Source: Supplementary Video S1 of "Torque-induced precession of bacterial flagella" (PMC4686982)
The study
The authors combine bead-assay experiments, fluid-mechanical simulations and theory to study how a flagellar filament moves when driven by its rotary motor on a cell fixed to a surface.

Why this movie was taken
It is one of three example recordings (S1-S3) from the bead assay. The E. coli cell (strain JHC36: ΔcheY, sticky fliC, ΔpilA, ΔmotAmotB) expresses a chimeric motor (PomA, PotB) from an IPTG-inducible plasmid. The cell body is stuck to the glass, and a 250 nm gold nanoparticle attached to a truncated flagellum serves as the position probe. There is no fluorescent marker. Single panel, greyscale, inverted microscope, high-speed camera, 23 °C. The printed clock runs from 0 to 298 ms over 299 frames, about 1 ms per frame; the methods give a camera rate of 2000 frames per second, so it is unsure whether frames were skipped. A white scale bar is shown; its length is not stated in the available text.

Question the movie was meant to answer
How does the nanoparticle on the flagellum move over time, and what does its path show about the motion of the filament?

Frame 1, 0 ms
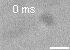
The system is a single flagellar motor turning a shortened filament while its cell body stays fixed to glass. Because the native MotA/MotB stators are deleted, torque must come from the plasmid-encoded PomA/PotB stators, which in other work let Na⁺ flow down its electrochemical gradient into the cell and push on the rotor. The rotor turns the rod, the hook and then the FliC filament; the hook is flexible, so the filament can tilt and swing as well as spin. Without CheY, the switch signal is missing, and such motors are known to turn counterclockwise only. A gold particle on the sticky filament reports its motion: simple spin about a fixed axis should give one closed circle, whereas added swinging of the filament's own axis should give loops within a larger path.

At 0 ms the filament is invisible, being far too thin for this contrast. The compact dark, slightly elongated spot is probably the nanoparticle, perhaps defocused or smeared by motion, and the fainter patch some distance away may be part of the cell body; neither identity is certain yet. One frame gives only a starting position, so whether the motor is turning, and how fast, is still unknown.

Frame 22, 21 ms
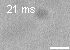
The filament appears to be making two motions at once: a fast one, probably motor-driven spin, and a slower swing of its whole axis. The nanoparticle shifts back and forth by a fraction of its own width within a few milliseconds, while its average position drifts, mainly after 7 ms. By 21 ms it has moved more than half its own width, mostly sideways around the faint patch rather than away from it. That patch stays in place, which supports it being the fixed cell body, so the filament moved and not the cell.

The dark spot also alternates between stretched and compact, and its long axis turns, as expected if the particle travels round a small orbit during each exposure. The flexible hook would let drag on the spinning filament push it sideways, but Brownian swinging about the hook could give a similar drift. The path has not closed, so neither steady precession nor the spin rate is established yet.

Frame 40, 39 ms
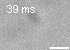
The filament keeps swinging in one direction, which makes slow, driven precession more likely than the Brownian wandering I left open. Over 18 ms the nanoparticle's average position moves nearly one particle-image width, at a fairly even pace and without a clear reversal. Random swinging about the hook should turn back more often, though one sweep cannot exclude it. The path also brings the particle closer to the still-stationary cell patch, so the pivot is probably not the centre of that patch.

The faster motion continues on top: the particle image lengthens and tilts differently every few milliseconds, as a small spin orbit would produce, although the clock lettering hides part of it from about 33 ms. In other work, lightly loaded motors turn once every few milliseconds. Probably the stators spin the filament while drag, perhaps increased by the nearby glass, pushes its tilted axis sideways around the flexible hook. The larger path remains open, so its period is still unknown.

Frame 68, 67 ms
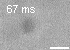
The filament keeps swinging in the same general sense, so the slow motion has now lasted through 67 ms without a sustained reversal, strengthening the case for driven precession. It sweeps about 60° further round its path, carrying the nanoparticle about one image width. Little of this comes before about 48 ms and most comes after, so the swing is uneven, as expected if Brownian jostling of the flexible hook adds to a steady drag-driven push.

The filament now carries the particle over the end of the cell body. From about 45 ms its image fades by about a quarter and spreads, probably because the particle sits at a different height there or is seen through the cell. The path curves around a point beside that end, so the motor probably sits there and not at the patch centre.

The motor probably keeps spinning throughout: the particle image returns to a similar lean about every 7 ms, while its centre jitters by only a few percent of its width. Blur from a wide spin orbit therefore explains the changing shape poorly; an elongated or lopsided particle turning with the filament fits better. One turn would take about 7 ms, or about 14 ms if the image looks alike after half a turn.

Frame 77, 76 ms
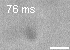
The filament swings onward in the same sense, but in a fast step: it sweeps nearly 40° in 9 ms, about twice its earlier pace, and the nanoparticle advances close to one of its own image widths. More than half of this comes after 72 ms.

A burst like this is probably a Brownian kick at the flexible hook adding to the steady drag-driven push. Spin carrying the particle the same way as the swing would also help, but the small jitter of its centre leaves little room for a spin orbit wide enough to do this alone.

The particle image still changes lean every millisecond, standing upright, tilting and lying sideways in turn. This interval is barely longer than the 7 ms beat, so it cannot test that estimate. The particle is leaving the cell end and its image becomes compact and strong again. The faint cell patch is now barely above the noise, and the larger path remains open.

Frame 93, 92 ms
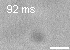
The filament keeps swinging without turning back, and its course now bends. The nanoparticle advances about two-thirds of its image width in 16 ms, mostly sideways, where before it travelled more lengthwise. A curved path is what precession about a tilted hook should draw, and random wandering would be less likely to keep it up this long. The preceding burst has faded to a slower pace, with almost no progress until about 79 ms. At this scale drag erases inertia, so each change of speed reflects the forces acting at that moment.

The spin continues with the swing: the particle image returns to a similar lean about every 7 ms, near-upright at about 80 and 87 ms and nearly sideways at about 82 and 89 ms. Between returns its long axis mostly turns counterclockwise in this view, the same sense as the swing. That fits one spin per 7 ms, or per 14 ms if the image looks alike after half a turn. The large loop is still open.

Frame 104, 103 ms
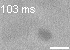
The filament now swings round a corner of its larger path. The nanoparticle advances about two-thirds of its image width in 11 ms, first almost purely sideways, then by 103 ms it also climbs back against its earlier lengthwise course. One long arc bending the same way is what a tilted axis precessing about the flexible hook would trace, so driven precession gains further support over random wandering, though the loop has not closed.

The faster rhythm is clear here. The particle image lies nearly sideways at 92 ms and leans the same way again at 99 ms; the lean at 96 ms returns at 103 ms only roughly, though overall the shapes repeat best about 7 ms apart. They match much less well after 3–4 ms, so the image is not simply alike twice in each beat. Probably the motor spins the filament once every 7–8 ms, although a spin of twice that period would also fit if the particle looks alike after half a turn. Motion blur explains the stretch poorly: the particle itself could be elongated, or a pair turning with the filament.

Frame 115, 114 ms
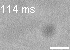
The filament keeps swinging round the bend, and its course has turned further in the same sense. The nanoparticle advances about half its image width in 11 ms: mainly sideways until about 110 ms, then almost entirely lengthwise, back against its early course. Having gone one way, across, and now partly back, the particle outlines the far side of a loop, as expected if a tilted axis precesses about the flexible hook. Brownian wandering alone could bend a path, but would be less likely to keep bending it the same way. The loop is still open.

The fast rhythm persists, less cleanly. The image leans one way at 103 and 110 ms and the opposite way at 105, 108 and 112 ms, but is only compact at 107 and 114 ms. The 3–4 ms spacing roughly fits my estimate of one spin every 7–8 ms, so the PomA/PotB motor is probably still turning at a similar rate, although sparse sampling could still hide a faster spin.

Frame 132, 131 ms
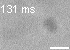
The filament swings on along the return side of its larger path, but slowly and in steps. The nanoparticle advances about half its image width in 17 ms, almost all lengthwise against its early course. Most of the gain comes by 117 ms and again after 125 ms; between these times it nearly halts. This unevenness fits a steady drag-driven push on the axis plus Brownian jostling at the hook. There is no sustained reversal, but the loop is still open.

The spin does not halt with the swing: the particle image goes on changing lean and repeats its shapes about every 7 ms, as closely as at any time so far. A pause in the swing without a pause in the beat shows that these are two separate motions, the motor still turning while the axis is held up. Between repeats the long axis mostly turns counterclockwise, in the same sense as the swing. The 7–8 ms spin estimate therefore survives, with about 14 ms possible if the image looks alike after half a turn.

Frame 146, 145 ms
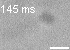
The filament completes its first circuit. The nanoparticle advances a little over half its image width in 14 ms, first lengthwise against its early course, then also back sideways, and by 145 ms it is almost back where it was at 0 ms. It has travelled along, across and back, always bending the same way, in a nearly circular loop. Driven precession about the flexible hook explains this better than Brownian wandering; one circuit takes about 145 ms, though only a second lap can show that it repeats.

The spin keeps a regular beat. The particle image leans one way at 131, 138 and 145 ms, with the opposite lean and a more compact shape in between, so its shapes repeat about every 7 ms. The swing itself advances fairly evenly, with no clear 7 ms stepping, so the particle probably sits close to the spin axis. This supports one turn every 7–8 ms, roughly 20 per circuit, or half as many if the image looks alike after half a turn.

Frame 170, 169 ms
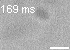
The filament has started a second circuit, rounding the far end of its path fast at first and then slowly. The nanoparticle advances about three-quarters of its image width in 24 ms, the greater part of it by 155 ms: first lengthwise, then increasingly sideways. It then creeps until about 165 ms without clear reversal. By 169 ms it lies where it was at about 20 ms, so it is retracing the opening stretch of the first lap, as expected if a tilted axis precesses about the flexible hook. The first lap did not slow in this way here, which points to Brownian jostling more than to a fixed obstacle near the glass.

The loop runs counterclockwise in this view, and the particle image's long axis also turns mostly counterclockwise between repeats, so spin and swing probably share a direction.

The image still repeats its lean about every 7 ms, for example near-sideways at 146 and 153 ms and again at 160 ms, so the motor keeps its pace while the swing slows.

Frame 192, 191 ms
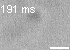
The filament swings on along its second circuit. The nanoparticle moves about three-quarters of its image width in 22 ms, mostly sideways until about 184 ms, then more toward the cell patch, still bending counterclockwise. By 191 ms it is where it stood at about 39 ms, some 150 ms earlier, so the second lap is following the first in both place and order. That is what driven precession about the flexible hook predicts, at a pace far slower than the suspected spin, though the lettering again covers part of the particle.

The lean of the particle image keeps a clear 7 ms beat, one of the most exact so far: shapes match 7 ms apart and match poorly at 3–4 ms. The motor therefore probably turns the filament once per 7 ms, or once per 14 ms if the particle looks alike after half a turn. The swing advances in small steps, but Brownian jostling could account for these.

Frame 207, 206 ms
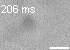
The filament keeps retracing its first circuit, the repeat needed to separate driven precession from chance wandering. The nanoparticle moves a little over half its image width in 15 ms, clears the lettering and heads toward the cell patch, much as it did between about 42 and 57 ms. Repeating both place and direction supports a circuit of about 150 ms. Probably the same drag-driven push on the tilted axis, acting about the flexible hook, is steering it again. Progress is fairly even, with one small stall near 197–201 ms.

As on the first lap, the particle image fades and spreads as the filament carries it over the end of the cell body. Because this recurs at the same place, it reports where the particle is, not a loss of the particle or of focus.

The lean of the image keeps changing with a beat of about 7 ms, slightly less exact here while the particle overlaps the cell. If each beat is one turn, the filament spins some 20 times per circuit.

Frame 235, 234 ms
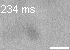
The filament carries on into its second circuit, retracing the lengthwise sweep it made at about 57–80 ms. The nanoparticle's average position moves a little over one image width in 28 ms, almost all lengthwise with a slight sideways drift. A longer stretch with the same direction and curvature strengthens driven precession about the flexible hook over Brownian wandering, with a circuit of about 150 ms.

Progress is uneven: the particle advances to about 214 ms, slips back about 5° of its path and inward by 218 ms, the clearest backstep so far, then races on to 224 ms. This happens while the particle crosses the cell end, where its image is faint and broad. Brownian jostling or a brief touch against the cell could hold it up; the first lap showed no backstep here, so a fixed obstacle is unlikely.

The particle image keeps its beat of about 7 ms through the backstep, so the motor did not reverse with it. That fits one spin per 7 ms, or per 14 ms if the image looks alike after half a turn.

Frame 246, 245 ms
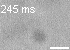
The filament swings round the same corner on its second circuit that it took at about 76–92 ms, so it now repeats a bend as well as a sweep. The nanoparticle advances about two-thirds of its image width in 11 ms: lengthwise with some sideways motion until about 240 ms, then almost purely sideways. Drag on the spinning, tilted filament, steering it about the flexible hook, explains a repeated counterclockwise turn better than Brownian wandering. Matching this corner to the first suggests a circuit of roughly 150–160 ms, a little longer than my first estimate. The pace is fairly even after a quick start, with no clear stall.

The particle image leans strongly at 234 ms, lies nearly sideways at 238, stands almost upright at 240, then leans the first way at 241 and faintly again at 245, after lying sideways at 243. The lean shared by 234 and 241 ms fits one spin in about 7 ms, with 245 hinting at a half-turn return, but a faster spin could still be undersampled.

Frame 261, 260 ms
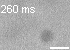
The filament swings along the far side of its second circuit, repeating the sideways run it made at about 92–103 ms. The nanoparticle's average position advances roughly 0.6 of its image width in 15 ms, almost purely sideways. The return climb that had begun by 103 ms is only hinted at by 260 ms and is no larger than jitter. Retracing sweep, corner and crossing in order is what drag-driven precession about the flexible hook predicts, with a circuit still near 150–160 ms. This pass is a little slower than the first, probably through Brownian jostling.

The faster motion again shows a beat. The particle image stands lengthwise at 248 ms, lies sideways at 250 and is compact at 252, then repeats that order at 255, 258 and 260 ms. That 7–8 ms repeat fits one spin per cycle, with brief stalls at 248–250 and 252–255 ms. If the same orientation returns each half turn, however, a spin near 15 ms also fits, and a faster undersampled spin remains possible.

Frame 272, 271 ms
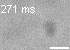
The filament rounds the next corner of its second circuit and starts the return climb, which was only a hint at 260 ms. The nanoparticle's average position advances about 0.7 of its image width in 11 ms, mostly lengthwise against its early course, with a smaller sideways shift. The first circuit made this turn at about 103–114 ms. The repeat strengthens drag-driven precession about the flexible hook, still with a circuit near 150 ms.

The climb is slowest around 264–266 ms and fastest at 268–270 ms; Brownian jostling at the hook could cause this as well as the spin. The particle image has a similar near-upright lean at 264 and 271 ms, so the roughly 7 ms beat recurs. Millisecond by millisecond its long axis turns mostly counterclockwise, in uneven steps, in the same sense as the swing. Uneven steps cannot tell one turn per beat from half a turn per beat, so a spin of 7 or 14 ms remains open, but the shared direction is better supported.

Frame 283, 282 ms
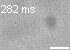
The filament swings up the return side of its second circuit, repeating the lengthwise run that began at about 114 ms, so drag-driven precession about the flexible hook keeps gaining support. The nanoparticle's average position advances about two-thirds of its image width in 11 ms, almost all lengthwise. The first pass nearly halted on this side, whereas this one runs quickly and fairly evenly after a slow start at 271–273 ms. The hold-up therefore does not belong to the place, and Brownian jostling at the hook explains it best; a circuit near 150 ms still fits.

The spin beat is at its most exact here. The particle image at 271, 272, 274, 275 and 276 ms is matched closely 7 ms later, with its long axis passing from sideways to upright and over again. As the swing now runs about twice as fast as on the first pass while the beat hardly changes, spin and swing are clearly separate motions, the one set mainly by the motor, the other by drag and jostling.

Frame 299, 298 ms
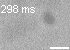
The filament all but completes its second circuit. The nanoparticle's average position advances about 0.4 of its image width in 16 ms, mainly lengthwise against its early course with a smaller shift back sideways, and ends close to where it was at 0 and 145 ms. The gain comes by about 292 ms; afterwards the particle only jitters. Two laps in the same order and sense, about 150 ms each, make driven counterclockwise precession much likelier than Brownian wandering.

The particle image goes on changing lean with a beat of about 7 ms even during the final pause in the swing, so the motor has not stopped. This is about 21 beats per circuit. Whether each is a whole spin or half a spin is still open, because a particle that looks alike after half a turn would give the same beat.

Probably the motor spins the tilted filament about its own axis, while drag near the glass turns that axis slowly about the flexible hook. Spin and swing appear to share a direction.

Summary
The PomA/PotB motor, probably powered by Na⁺ inflow, turns a truncated filament through its flexible hook while the cell body stays on the glass. The nanoparticle reports two motions of the filament: a slow swing of its axis and a fast spin. The axis swung over the end of the cell until about 76 ms, rounded a corner by 92 ms, crossed at 92–103 ms and returned lengthwise, closing its first lap at 145 ms. A second lap retraced this nearly circular course counterclockwise in this view and was essentially complete at 298 ms. One circuit takes about 150 ms on the printed clock (6.7 per second). Throughout, the particle's lean repeated about every 7 ms, some 21 times per circuit, even when the swing paused, as at 117–125 ms. Probably drag on the spinning, tilted filament, increased by the nearby glass, drives the swing, with Brownian jostling making it uneven.

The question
The movie answers largely. The nanoparticle follows a large repeated circle, not one small spin circle, while its image turns far faster, so the filament precesses about its hook as it spins. A tilted filament simply carried round once per motor turn, as reported for larger beads that the surface keeps from spinning about the filament axis (PMC9133114), would not show the fast beat. Lean and swing both turn counterclockwise, so spin and precession probably share a direction; in the companion recordings S2 and S3 the particle's small and large loops also share one sense. The mechanism is not shown directly. The spin rate has two candidates, about 145 or 72 turns per second by the clock, depending on whether the particle looks alike after half a turn. The paper's supplement lists about 13 circuits and 170 spins per second. Its circuit rate is twice mine, as expected if each frame really lasted 0.5 ms; the slower candidate would then become about 150 spins per second, the closer match.

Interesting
1. *Uneven precession.* The swing raced at 72–76 ms, nearly halted at 117–125 ms, crept at 155–165 ms and stepped back near 215–218 ms. The slow places differed between laps, which favours Brownian forces over a sticky spot or a stiff direction of the hook. Two laps are few: average speed by position over many laps, and vary viscosity.

2. *A particle that shows its own roll.* The lean changes regularly while the particle's centre hardly shows the 7 ms beat, so an elongated, paired or lopsided particle is likelier than orbit blur. I am confident of the beat, less so of its cause. Shorter exposures and electron microscopy of the particles would decide between one and two beats per turn.

3. *Motor at the cell end.* The loop's centre lies beside one end of the rod-shaped cell, and the particle fades and spreads on both laps as it crosses that end. The motor probably sits there, with the filament held at a fairly constant tilt, since the loop's radius varies by only about 6%. Membrane and basal-body labels could confirm the pivot; hook-stiffness mutants could test the tilt.

